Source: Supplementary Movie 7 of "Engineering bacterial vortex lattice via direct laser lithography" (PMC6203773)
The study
The authors place a dense suspension of swimming Bacillus subtilis (strain 1085, about 10^10 cells per cm3) in a droplet on a glass slide carrying 3D-printed vertical micropillars, and film how the pillars affect collective swimming.

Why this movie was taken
It is part II of a lattice-size scaling experiment. Several square arrays with different numbers of pillars are in one field, with pillar-free areas between them. Pillars (small bright spots) are about 14 µm wide and 150 µm tall and pierce the droplet; the spacing in this experiment is 70 µm. The slide is inverted so that bacteria gather at the lower, air-exposed surface. Transmitted light, 10x objective, no fluorescent marker; the grey texture between pillars is the bacterial suspension. Long bright bars at the left are not explained in the text. The corners of the field are dark. Played at real-time speed; recordings were made at 30.0–52.7 frames per second, exact rate here not stated. No clock or scale bar.

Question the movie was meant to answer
Does the number of pillars in an array affect how the bacteria move inside it, and how does this compare with the pillar-free areas?

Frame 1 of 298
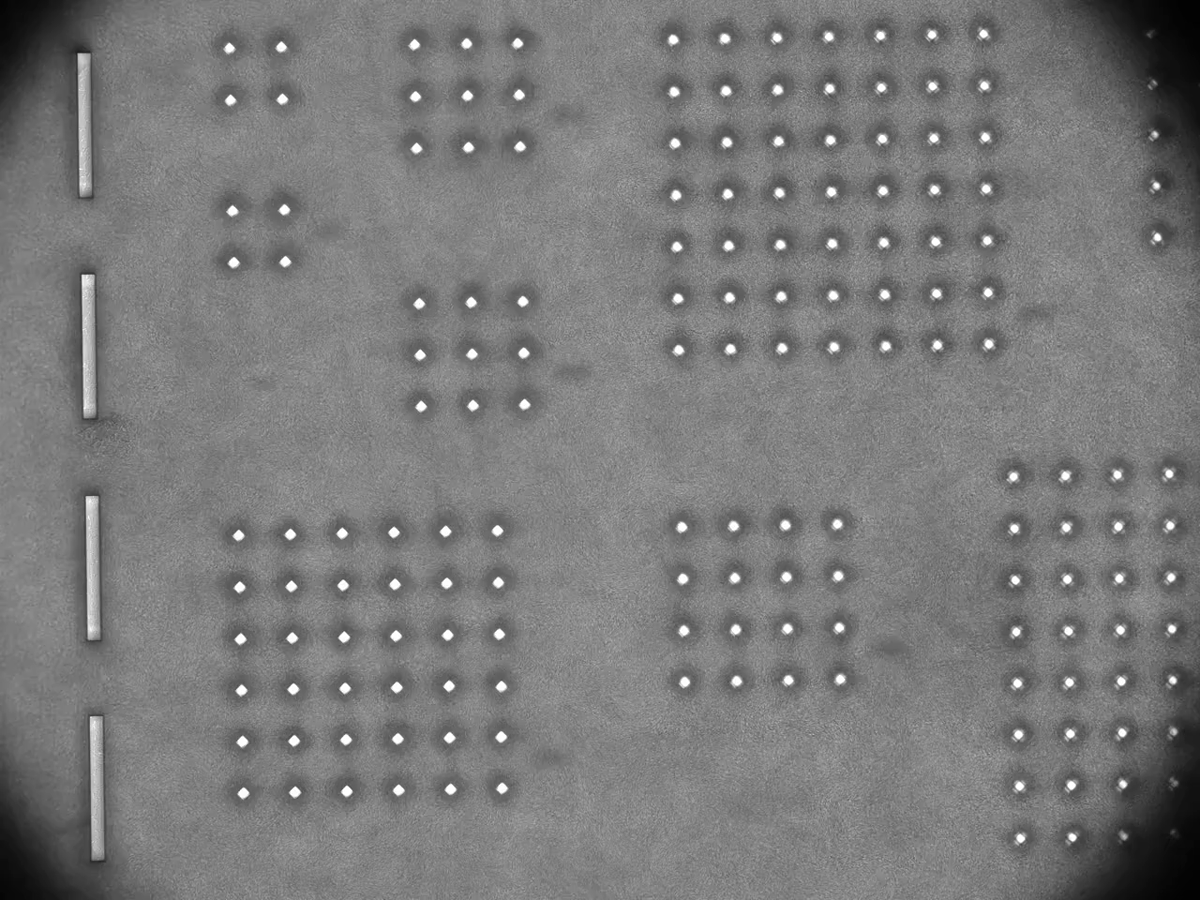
The living system is a crowd of *Bacillus subtilis*, rods a few micrometres long, each pushed by a rotating bundle of flagella. A swimming cell drives fluid outward along its axis and draws it in from the sides. At about 10^10 cells per cm³, neighbours collide, align and ride each other's flows. In other dense suspensions this produces bacterial turbulence, meaning jets and swirls tens of micrometres across that keep forming and breaking up. The cells consume oxygen quickly, so gathering at the air-exposed surface probably helps keep them motile.

Pillars give this crowd fixed obstacles, and the 70 µm spacing is probably close to the natural swirl size. Each gap could therefore hold a swirl and influence the ones beside it. Spacing is held constant while the arrays run from 2×2 through 3×3, 4×4 and 6×6 to 7×7, plus larger ones cut off by the field edge, so the test is whether such ordering needs many neighbours.

The suspension now fills both the arrays and the open areas as a fine, streaky grain, without large voids or clumps, which fits a dense layer of locally aligned cells. The dark halos around pillars are probably optical or a curved meniscus, not accumulated bacteria. A single frame cannot show swimming direction or rotation, so any difference between arrays remains open.

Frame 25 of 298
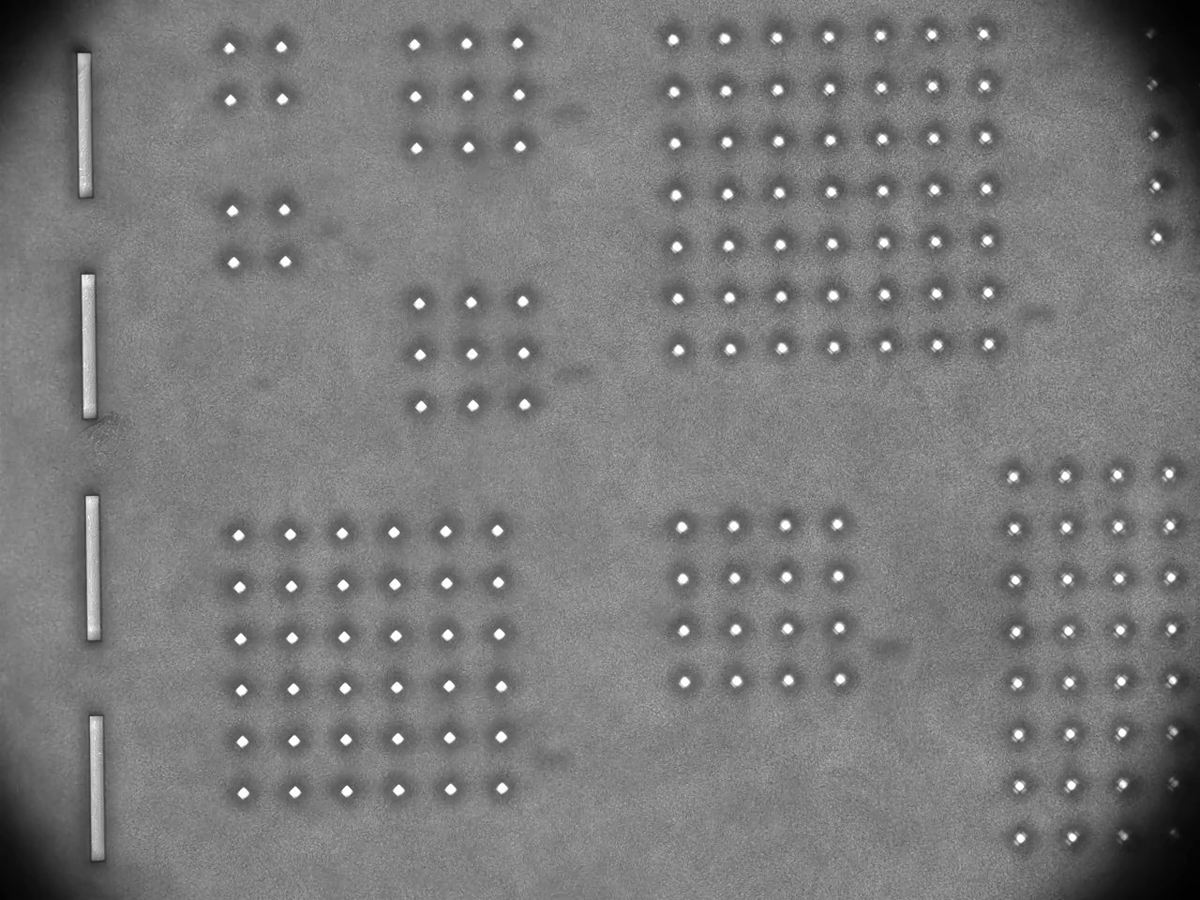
The bacteria are already circulating collectively, although the layer stays evenly spread. Bands of cells slide coherently from frame to frame, so the fine grain is mostly moving bacteria. In the open areas the crowd streams at about 1.6 µm per frame, or 47 to 83 µm/s at the reported recording rates, and a clockwise swirl roughly 100 µm across gathers between the lower 3×3, the 6×6 and the 4×4. Inside the gaps of the larger arrays cells move at about half that speed, probably because the pillars drag on the fluid.

Each gap of the 7×7 holds one swirl, and about 98% of neighbouring gaps turn in opposite directions, a checkerboard. Where two swirls meet across an open gap edge, opposite rotations carry cells the same way there, so the pattern avoids shear. In the upper 2×2, the lone gap turns weakly counterclockwise and then switches as the interval ends. The order clearly existed before filming began. The dark smudges beside several arrays stay put and are probably not swarms.

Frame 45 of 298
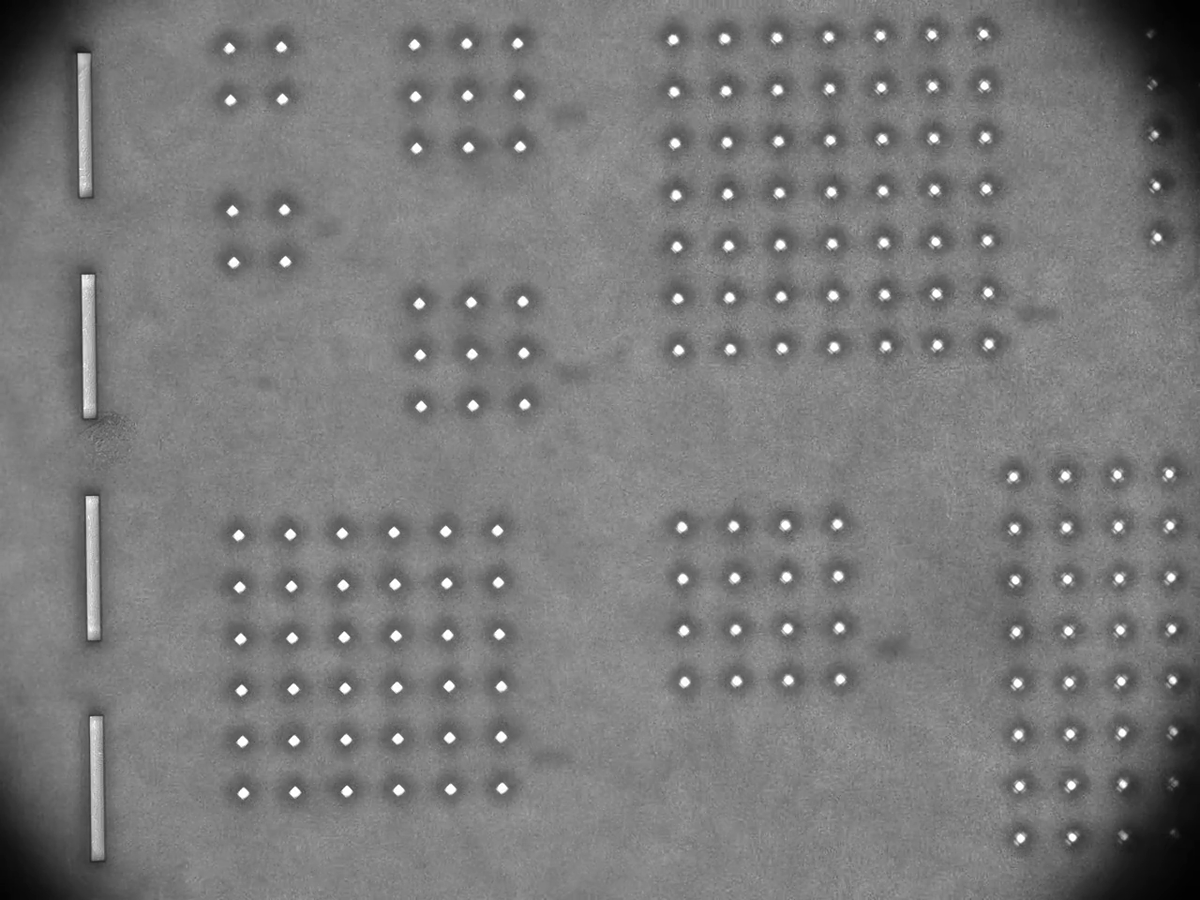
The bacteria keep their rotation in the large arrays while flow in the open suspension rearranges. In the 7×7, neighbouring gaps still oppose each other in about 98% of pairs, and the 4×4 reaches about 97%. The upper 2×2's lone gap, counterclockwise at first, now turns clockwise. In the open areas, many places change their direction of turning over this 0.4 to 0.7 s: the clockwise swirl near the lower 3×3 weakens, and a counterclockwise one builds on the far side of the 4×4 from the 7×7.

Density stays even throughout, because crowded cells and the fluid they drive recirculate. Nearly 1 to 1.5 s has passed, still only a small part of one turn in a gap, where the flow is slow. The neighbours' agreement must therefore come from alignment and flow coupling between gaps, not from cells travelling round and carrying a direction with them. The grain softens across the whole field at once, which is compression and not a change in the cells.

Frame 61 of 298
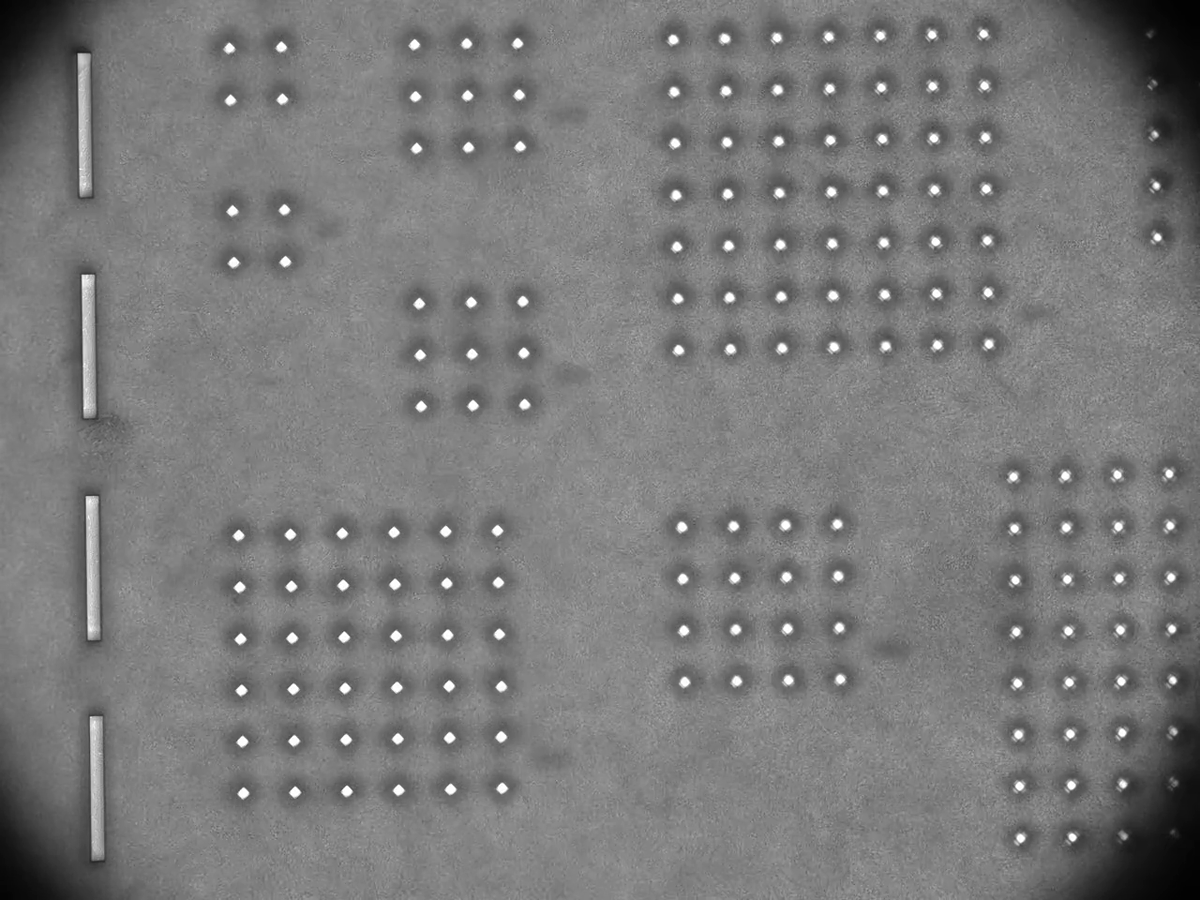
The bacteria hold the 7×7 checkerboard for another 0.3 to 0.5 s, with about 96% of neighbouring gaps opposed, but the small arrays are less settled. In the 4×4, the middle gap on the edge facing the darker zone reverses, so it now turns with its neighbours instead of against them and opposition falls to about 79% of pairs. The upper 3×3 drops to about 58%, close to the 50% expected by chance. Outside, the clockwise swirl near the lower 3×3 rebuilds.

The layer remains even from the 2×2 arrays to the 7×7. One likely reason is that every region faces the same air surface, so oxygen supply should be similar inside and outside the arrays, giving cells little aerotactic cue to move between them. Pillar number acts on the direction of swimming instead. An outer gap of a small array has few neighbours to oppose it and turbulence beside it, which probably lets it reverse.

The patch at the bar end stays in place and is not a bacterial swirl.

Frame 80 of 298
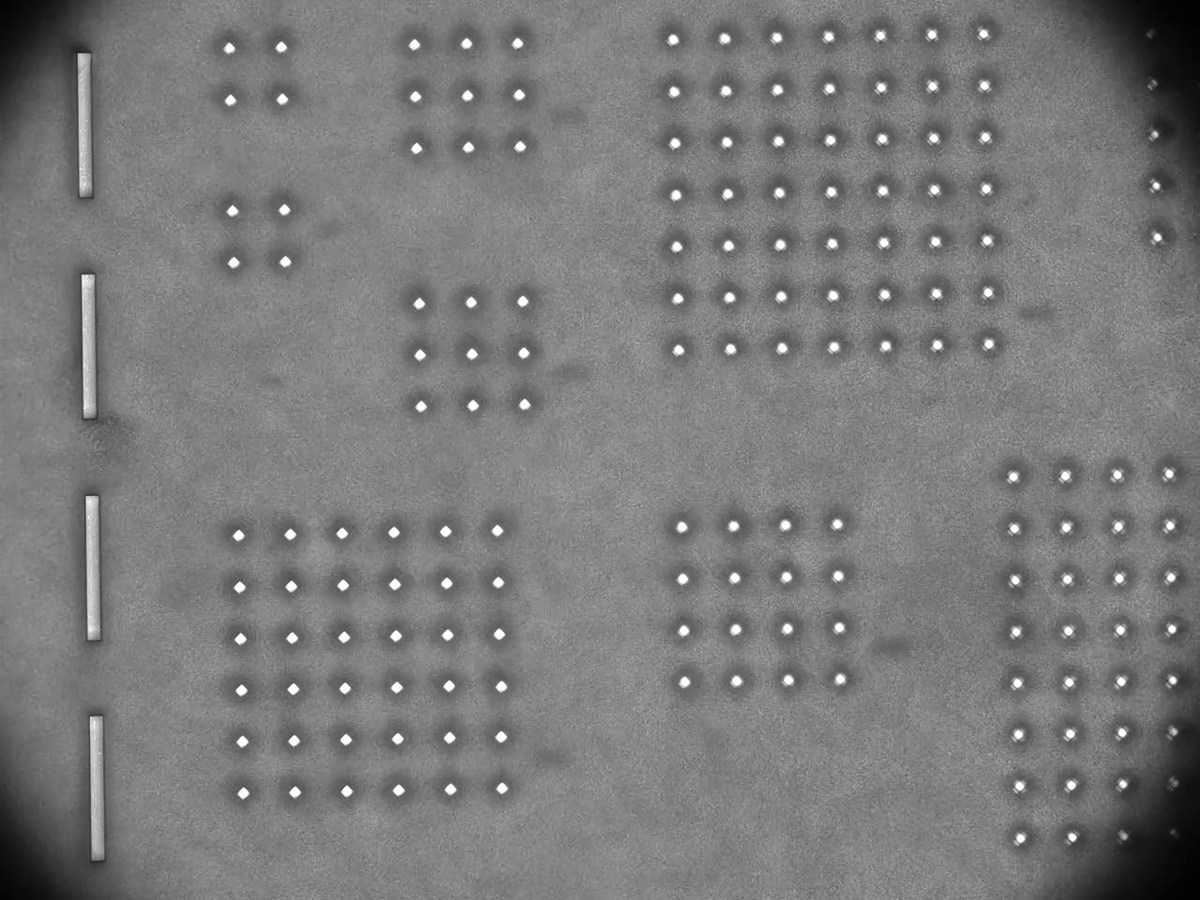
The bacteria keep rotating in near-perfect alternation in the 7×7, where about 99% of neighbouring gaps are opposed, and the 6×6 stays near 91%. The 4×4 is still sorting itself out: the edge gap facing the darker zone resumes its former direction, a corner gap beside it switches sense as the interval goes on, and near the end the central gap reverses too. The upper 2×2 also turns from clockwise to counterclockwise. In the open suspension a clockwise swirl forms between the 7×7, the 4×4 and the large cut-off array.

The number of neighbours helps explain these differences. A 2×2 array encloses one gap and a 3×3 four, all facing open, turbulent suspension. The 4×4 has one fully surrounded gap and the 7×7 has sixteen. In other confined *B. subtilis* suspensions, swirls joined by openings can lock into opposite or matching rotation; here they lock into opposite rotation. The central gap's reversal shows that four neighbours alone do not guarantee stability when those neighbours are themselves on the edge.

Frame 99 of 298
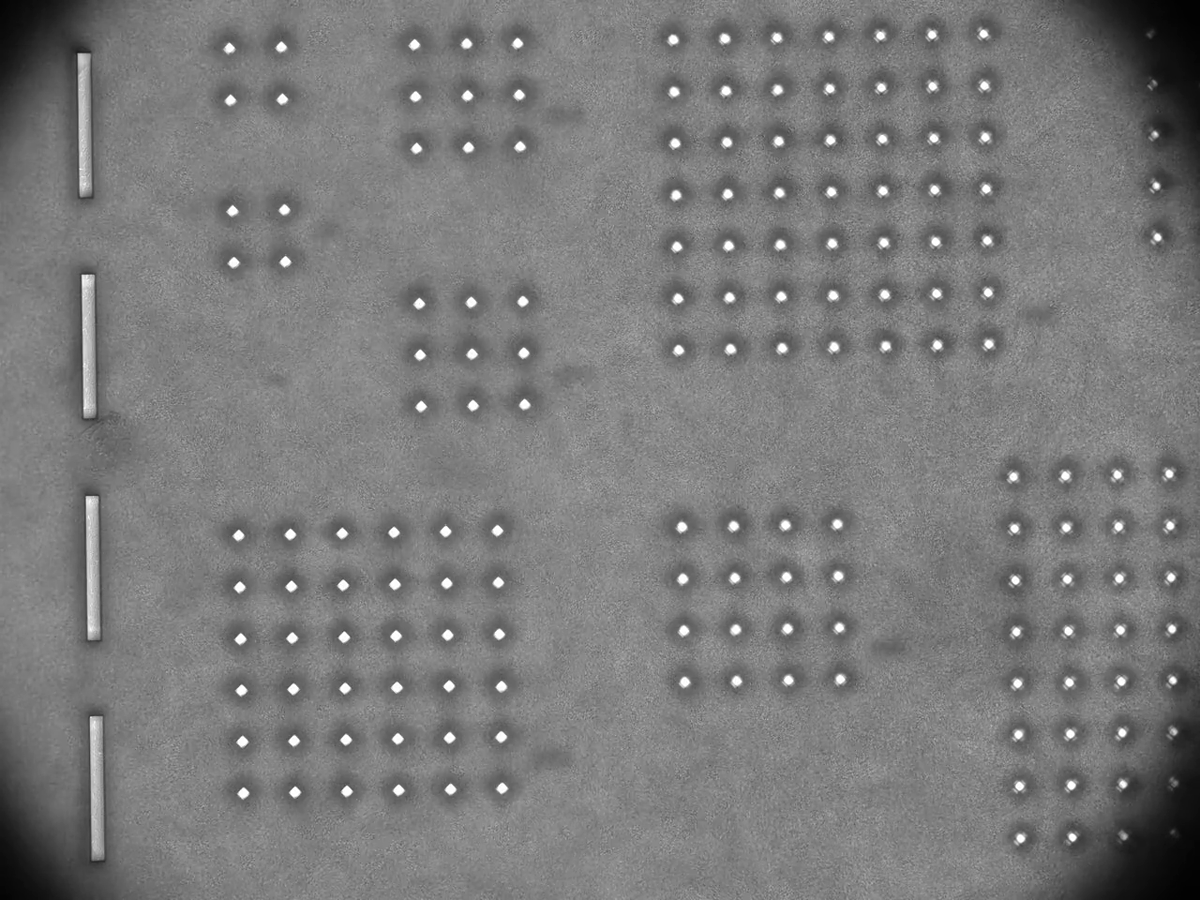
The bacteria show the contrast between arrays clearly over this 0.4 to 0.6 s. In the 7×7, essentially every gap opposes its neighbours throughout. In the 4×4, the central gap and the edge gap beside it run reversed together for part of the interval, so they still oppose each other but clash with the rest, and opposition falls to about 64% of pairs. Both then return to their earlier directions, which suggests the surrounding swirls pull them back.

About 1.9 to 3.3 s have now passed. At a fixed place in the open suspension, memory of rotation falls to half within about 15 frames, 0.3 to 0.5 s, and only about 64% of places end this interval turning as they began, against 50% by chance. A gap in the 7×7 keeps its sense for far longer. Density stays nearly even in both cases, because crowded cells and the fluid they drive recirculate rather than pile up. Persistence of rotation, not crowding, is what separates the arrays from the open areas.

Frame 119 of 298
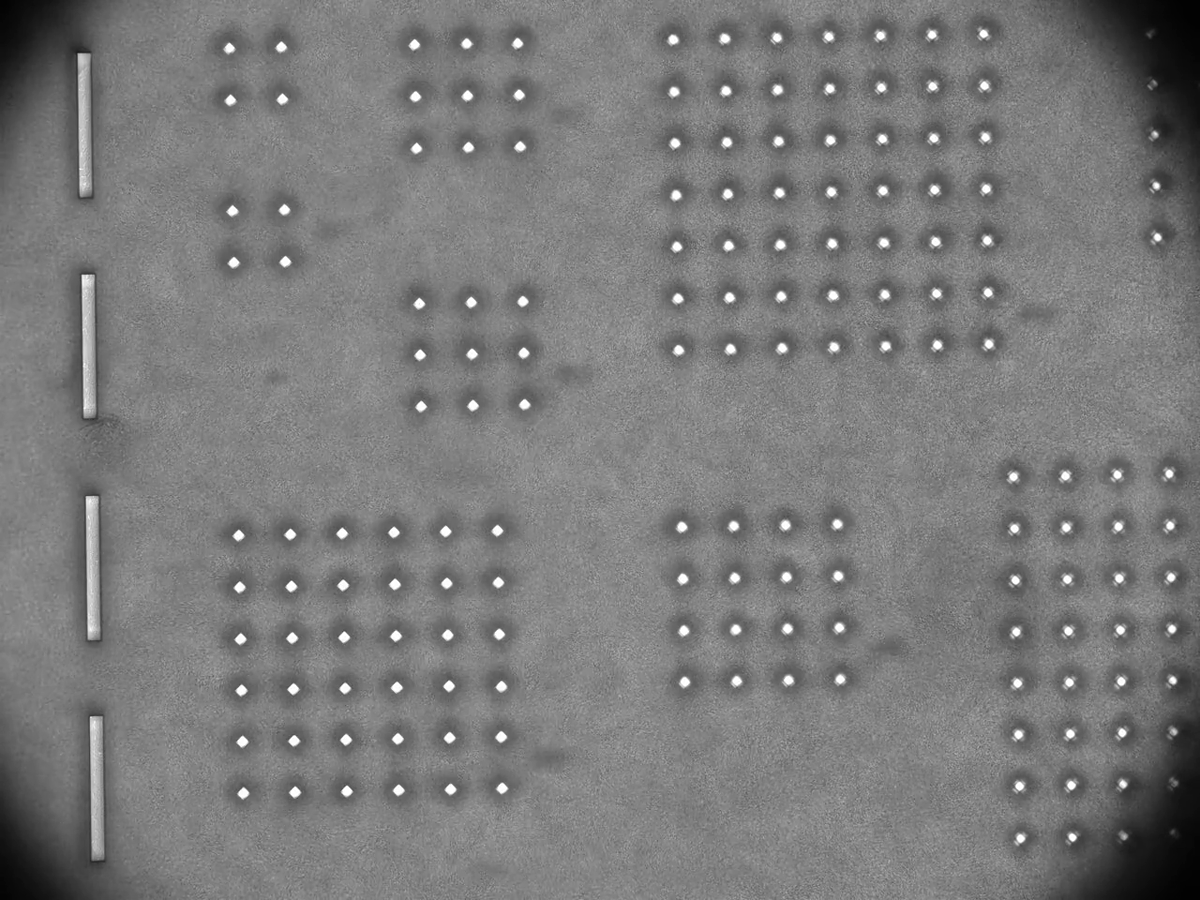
The bacteria keep the 7×7 fully alternating for another 0.4 to 0.7 s while the 4×4 completes its own checkerboard: the corner gap that had been turning the wrong way reverses and now opposes both its neighbours. The two 3×3 arrays manage only about 71% and 50%. Between the 4×4 and the 7×7, the open stream slows, stops and starts to reverse, so a corridor without pillars does not hold its direction.

At the scale of one cell, a pillar about 14 µm wide is several body lengths across. In other work, rods that meet a wall turn and swim along it, and the wall also slows the fluid they drive. Each pillar could thus steer local swimming and anchor the edges of neighbouring swirls without collecting cells. The slower flow inside the gaps and the fixed swirl positions there fit this anchoring, although the cell-scale steering is not resolved.

The smudges keep their places beside the arrays, so they are probably out-of-focus printed marks.

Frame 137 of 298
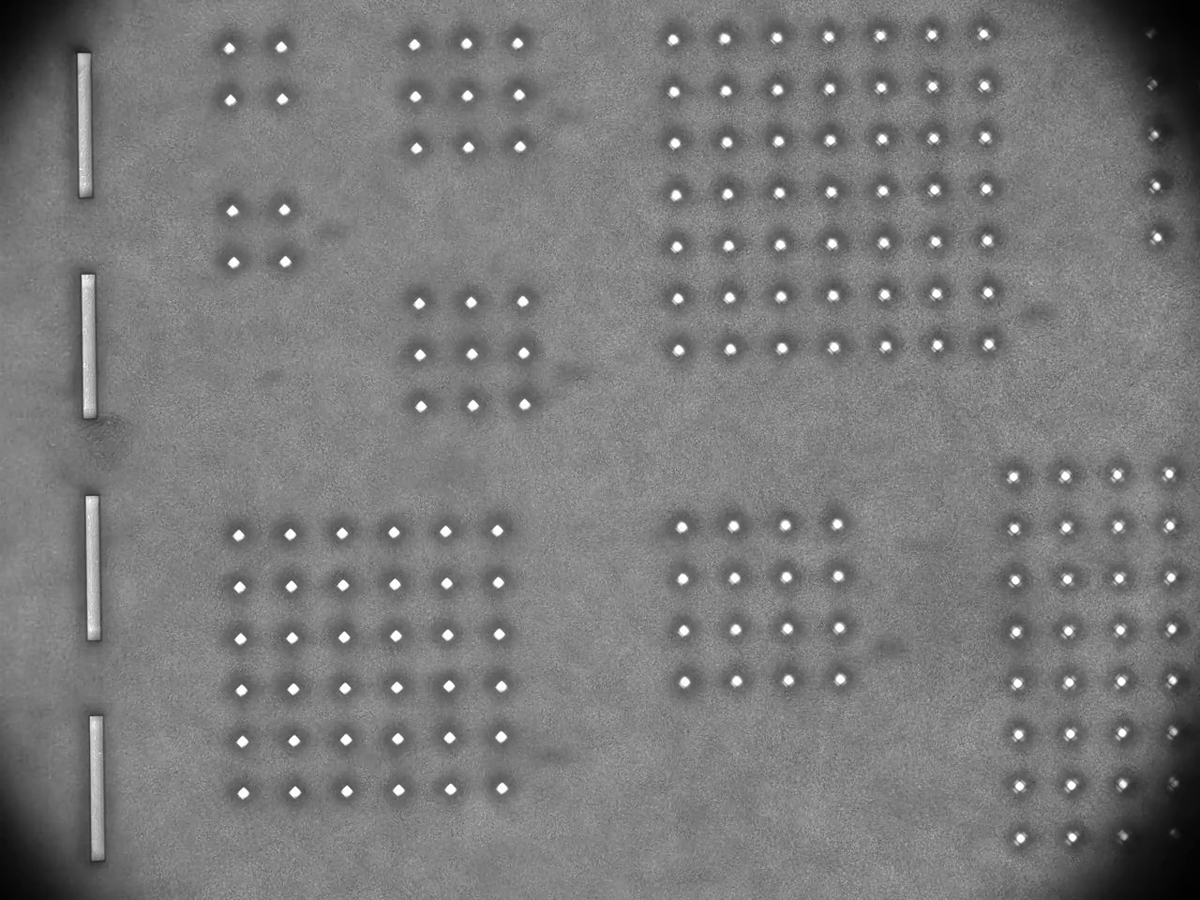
The bacteria turn every gap of the 4×4 against its neighbours during this 0.3 to 0.6 s, so sixteen pillars can hold a complete checkerboard for a time. The 7×7 slips slightly, to about 94% of pairs, as one corner gap and one inner gap reverse briefly. In the open corridor between these arrays the stream now runs opposite to its direction a moment earlier, and a counterclockwise swirl grows there.

The lattice geometry helps explain how order and even density coexist. Pillars 14 µm wide at 70 µm spacing fill only about 3% of the area and leave openings of roughly 56 µm, many body lengths for a swimmer. Cells can pass freely between gaps and the open suspension, and the array is too porous to trap them. Pillars instead pin where swirls sit while cells are exchanged through the openings. Those openings let neighbouring swirls drag on each other, but expose a 2×2 array's single gap to outside turbulence on all four sides.

